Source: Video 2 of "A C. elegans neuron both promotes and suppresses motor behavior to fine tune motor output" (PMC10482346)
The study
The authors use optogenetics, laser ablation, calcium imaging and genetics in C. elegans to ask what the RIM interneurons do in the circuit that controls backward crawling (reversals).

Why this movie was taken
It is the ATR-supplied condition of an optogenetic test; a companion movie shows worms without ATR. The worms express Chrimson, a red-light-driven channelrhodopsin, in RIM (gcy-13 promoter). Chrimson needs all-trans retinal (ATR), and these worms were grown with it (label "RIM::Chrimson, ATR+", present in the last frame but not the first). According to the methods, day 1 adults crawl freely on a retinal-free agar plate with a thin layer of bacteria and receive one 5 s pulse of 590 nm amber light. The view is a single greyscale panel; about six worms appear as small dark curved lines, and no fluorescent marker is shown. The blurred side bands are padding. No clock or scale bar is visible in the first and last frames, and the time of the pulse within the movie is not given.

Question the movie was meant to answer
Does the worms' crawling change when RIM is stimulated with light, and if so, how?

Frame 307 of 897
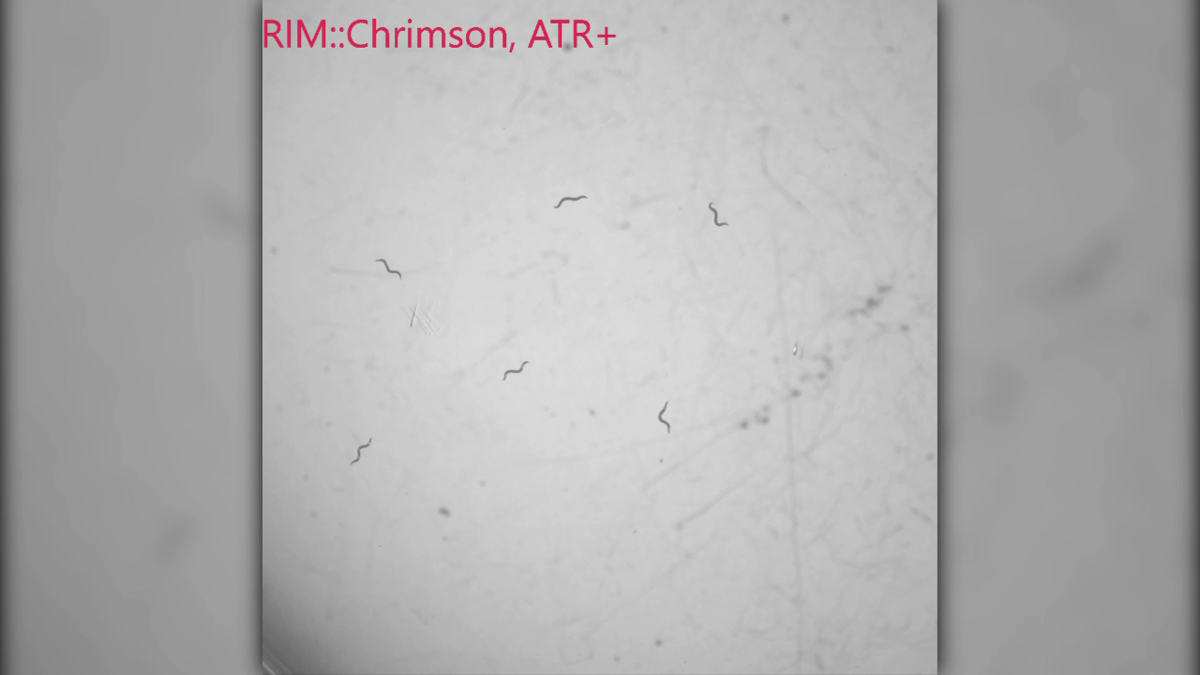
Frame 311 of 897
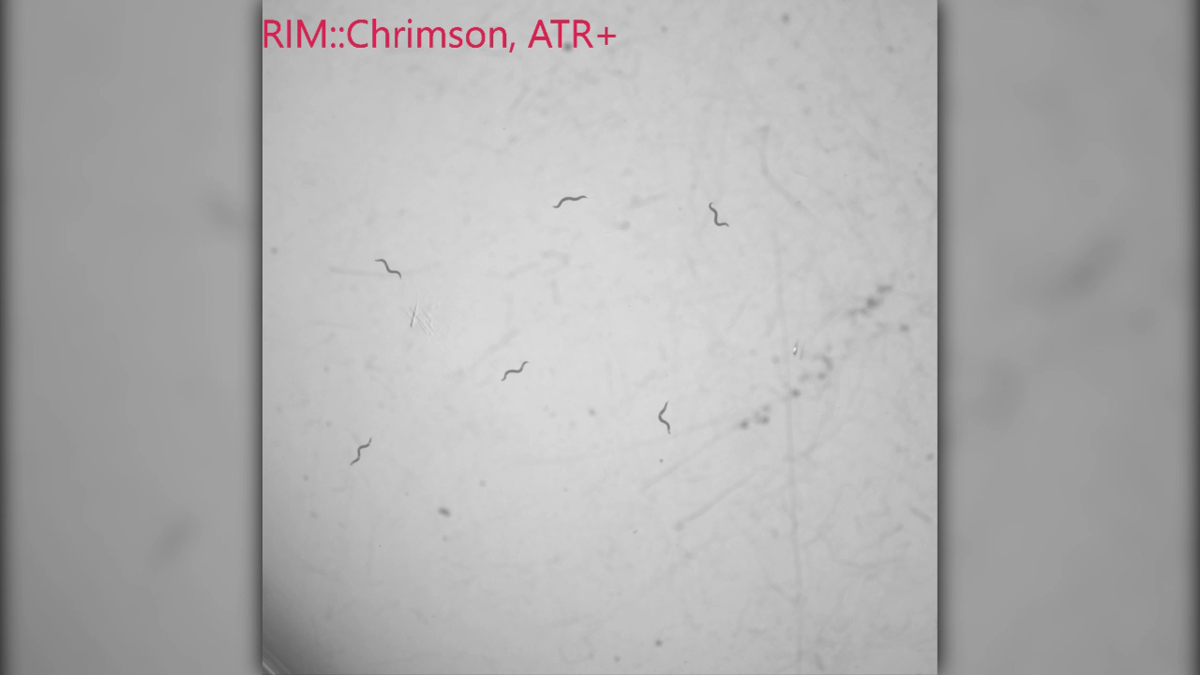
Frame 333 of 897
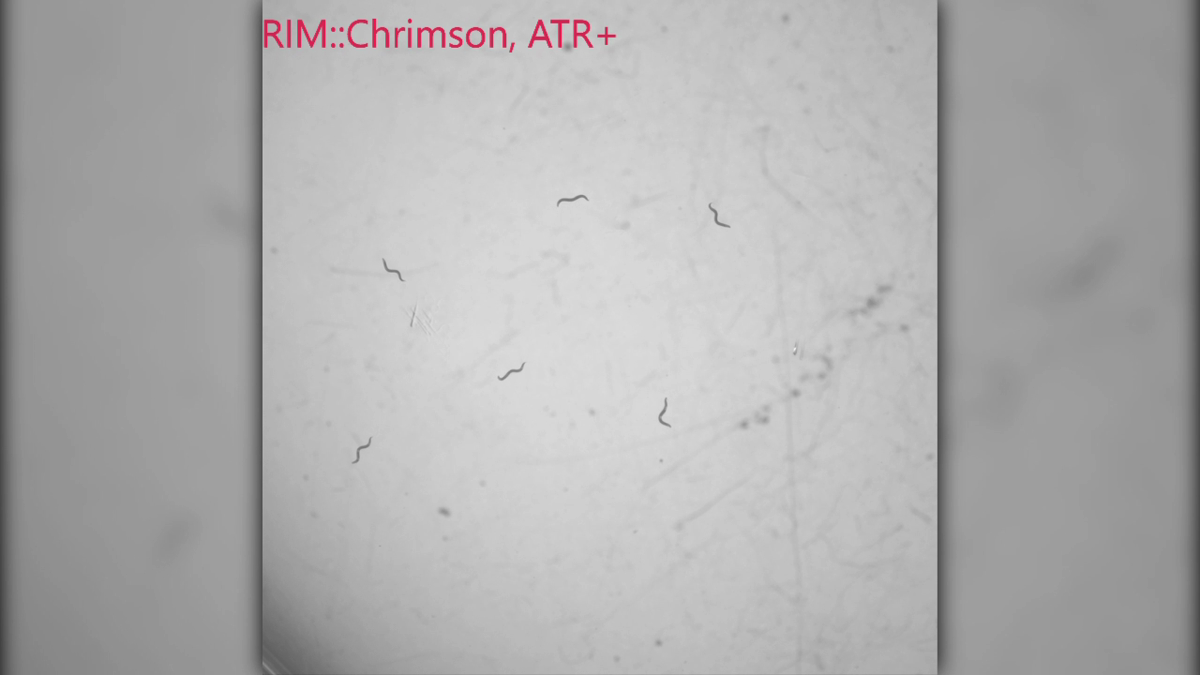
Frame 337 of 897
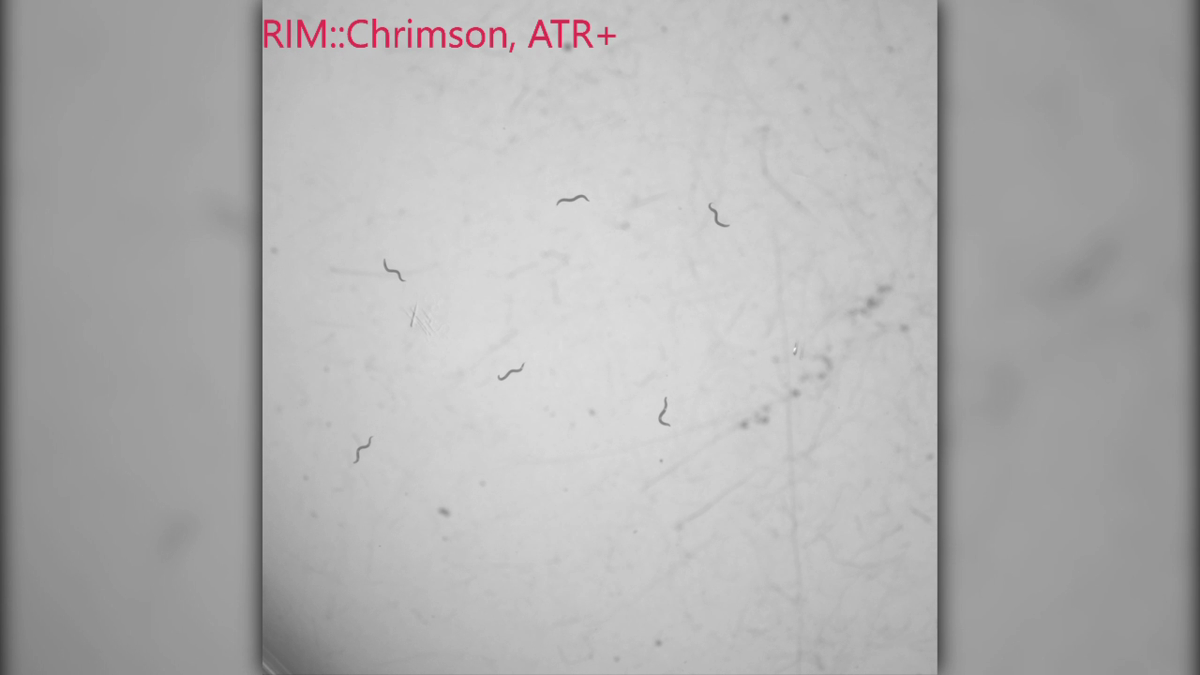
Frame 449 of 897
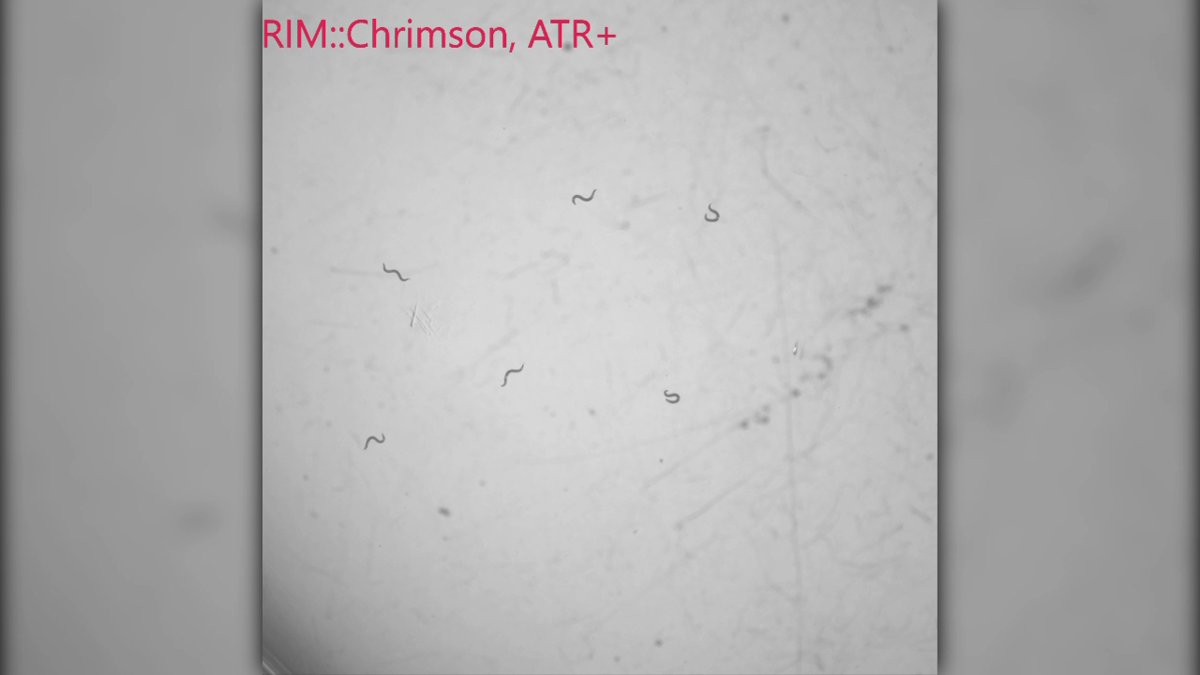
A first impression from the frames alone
The longest evoked reversal does not end in an omega turn, but a shorter spontaneous one in the same animal does. Seen: during the pulse the lower right worm backs about 1.6 body lengths, then opens its S and leaves on a new course without closing a ring. Without light it later backs about half a body length and closes into an omega ring (frames 845-897). The upper right worm backs only about a third of a body length in the pulse and makes an omega turn. Established: longer spontaneous reversals are usually more likely to end in omega turns. Inference: prolonged RIM drive may separate reversal length from turn choice, perhaps by delaying or suppressing the turning neurons. Chance is a strong alternative.

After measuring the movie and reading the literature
Worm's longest light-driven reversal ended without omega turn
In one filmed worm, lighting up the RIM neurons drove it backward for one and a half body lengths and it then simply went forward, yet later it backed up half a body length unprompted and curled into a tight omega turn; with one event of each kind this fits the known variability of worm escape behaviour.

The tests that would decide the cause could not be run: many evoked and unprompted reversals compared at equal length, with neural imaging and mutants. What follows is one worm of six, with one evoked and one late event.

The description holds up. Light comes on at frame 307 and off at 481. Distance crawled was measured along each worm's own path. The lower right worm backs through the pulse, slows after light-off and stops 16-20 frames later, having covered 1.5 body lengths. It folds tightly near frames 425-461, with head-tail angles up to about 150 degrees, but it is still backing, tail leading round a hairpin. When it goes forward the angle is at most 105 degrees and no ring closes. It leaves about 94 degrees off its old course. Later, unlit, it backs 0.54 body length and closes a ring still closed at the last frame.

The inference that RIM drive separates reversal length from turn choice is not supported. Of two unprompted reversals of 0.54 body length, one formed a ring and one had not by the end of the film; the second worm's hooked head reached 161 degrees, so its ending is not fully certain. One of six evoked responses led to an omega, begun while RIM was driven, so the drive does not always block turning. That worm is a poor comparison, having just left another omega. The other four evoked responses had no ring and were short.

Published work makes the event unremarkable. In the nearest study, 272 of 594 light-evoked reversals ended without a turn, although turning dominated after long backing, which counts against a purely ordinary reading. Touch experiments show the same length relation. Animals lacking tyramine make fewer reversal-omegas, the opposite of suppression by RIM.

One alternative stays open: removing the light dropped this worm into forward crawling before its turning neurons fired. The slowing after light-off favours it; four of six worms resumed forward during the light and cannot test it.

Without retinal, none of five testable worms reversed during the light. No second stimulated movie exists, and the N2 movie could not give reversal lengths. Searched by keyword, the paper and its supplement do not score turns; Figures 1 and 2, which show this experiment, plot only mean velocity and response index.

Verdict: observation real, one event of each kind, most likely normal variability.

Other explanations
(1) Light-off ended this reversal before the turning module fired (about 20%, untested inference). For: backing slowed in the samples after light-off and stopped within 16-20 frames, without omega posture. The centre worm's second run (465-493) also ended near light-off without a ring. Against: 4 of 6 worms resumed forward during the light; only 2 bear on the idea, and one of those runs is just 0.14 body length.
(2) RIM drive suppresses or delays turning neurons, the reader's inference (about 5%, untested). For: 5 of 6 evoked responses had no omega, including the longest. Against: the 1 omega began under light; the other 4 runs without omega are short (single runs up to 0.59 body length); published work says RIM tyramine favours omegas: tdc-1 mutants have fewer reversal-omegas, ser-2 mutants make shallower ones at a normal rate.
(3) The tail-led hairpin had already reoriented the animal about 90 deg (about 4%). Fold and course change are seen; causation is untested.
(4) Artefact of tracking, splicing or plate jolt (about 1%). Images and registration speak against it, although two worms' late reversals started 4 frames apart, unexplained.
The upper right comparison is confounded: that worm had just left one omega before light-on.

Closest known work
Nearest: PMC7338056 (passages opened). Optogenetic touch-neuron or AIB activation; reversals end in forward (type I) or omega (type II); turn rate grows with duration, outcome varies by trial. Same: both outcomes after evoked reversals. Differs: other neurons driven, hundreds of trials. Left as new: only a single example of a long directly RIM-driven reversal ending type I.
PMC8570696 (passages opened): RIM transmitters lengthen reversals; pure reversals and reversal-omegas have distinct kinetics; tdc-1 lowers the reversal-omega fraction. Differs: the passages read are mutants off food, not a RIM pulse.
PMC3614513 (passages opened): omegas more likely after >3 body bends; RIM tyramine deepens them through SER-2. Differs: touch-evoked.
PMC8932558 and PMC6062986 (not opened; search results only): RIM co-transmission and tyramine in escape. A last search on RIM or tyramine delaying omegas showed no closer title.

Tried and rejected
Plate jolt making the late reversals of two worms start together (779 and 783): a first registration suggested about 0.2 px drift, but fits on two debris regions showed no step; the coincidence is left as chance or an unseen cause.
Ring detection by Euler number: finds the three true rings but also flags the fold at about 449-459, so folds were checked by eye.
Head-tail angle as an omega test: also high in the backing fold (148 deg) and in the upper middle worm's hooked head (161 deg), so not used alone.
Length-omega relation from N2 Video 3: rings are visible, but about 1 frame/s and stage jumps prevented length measurement.

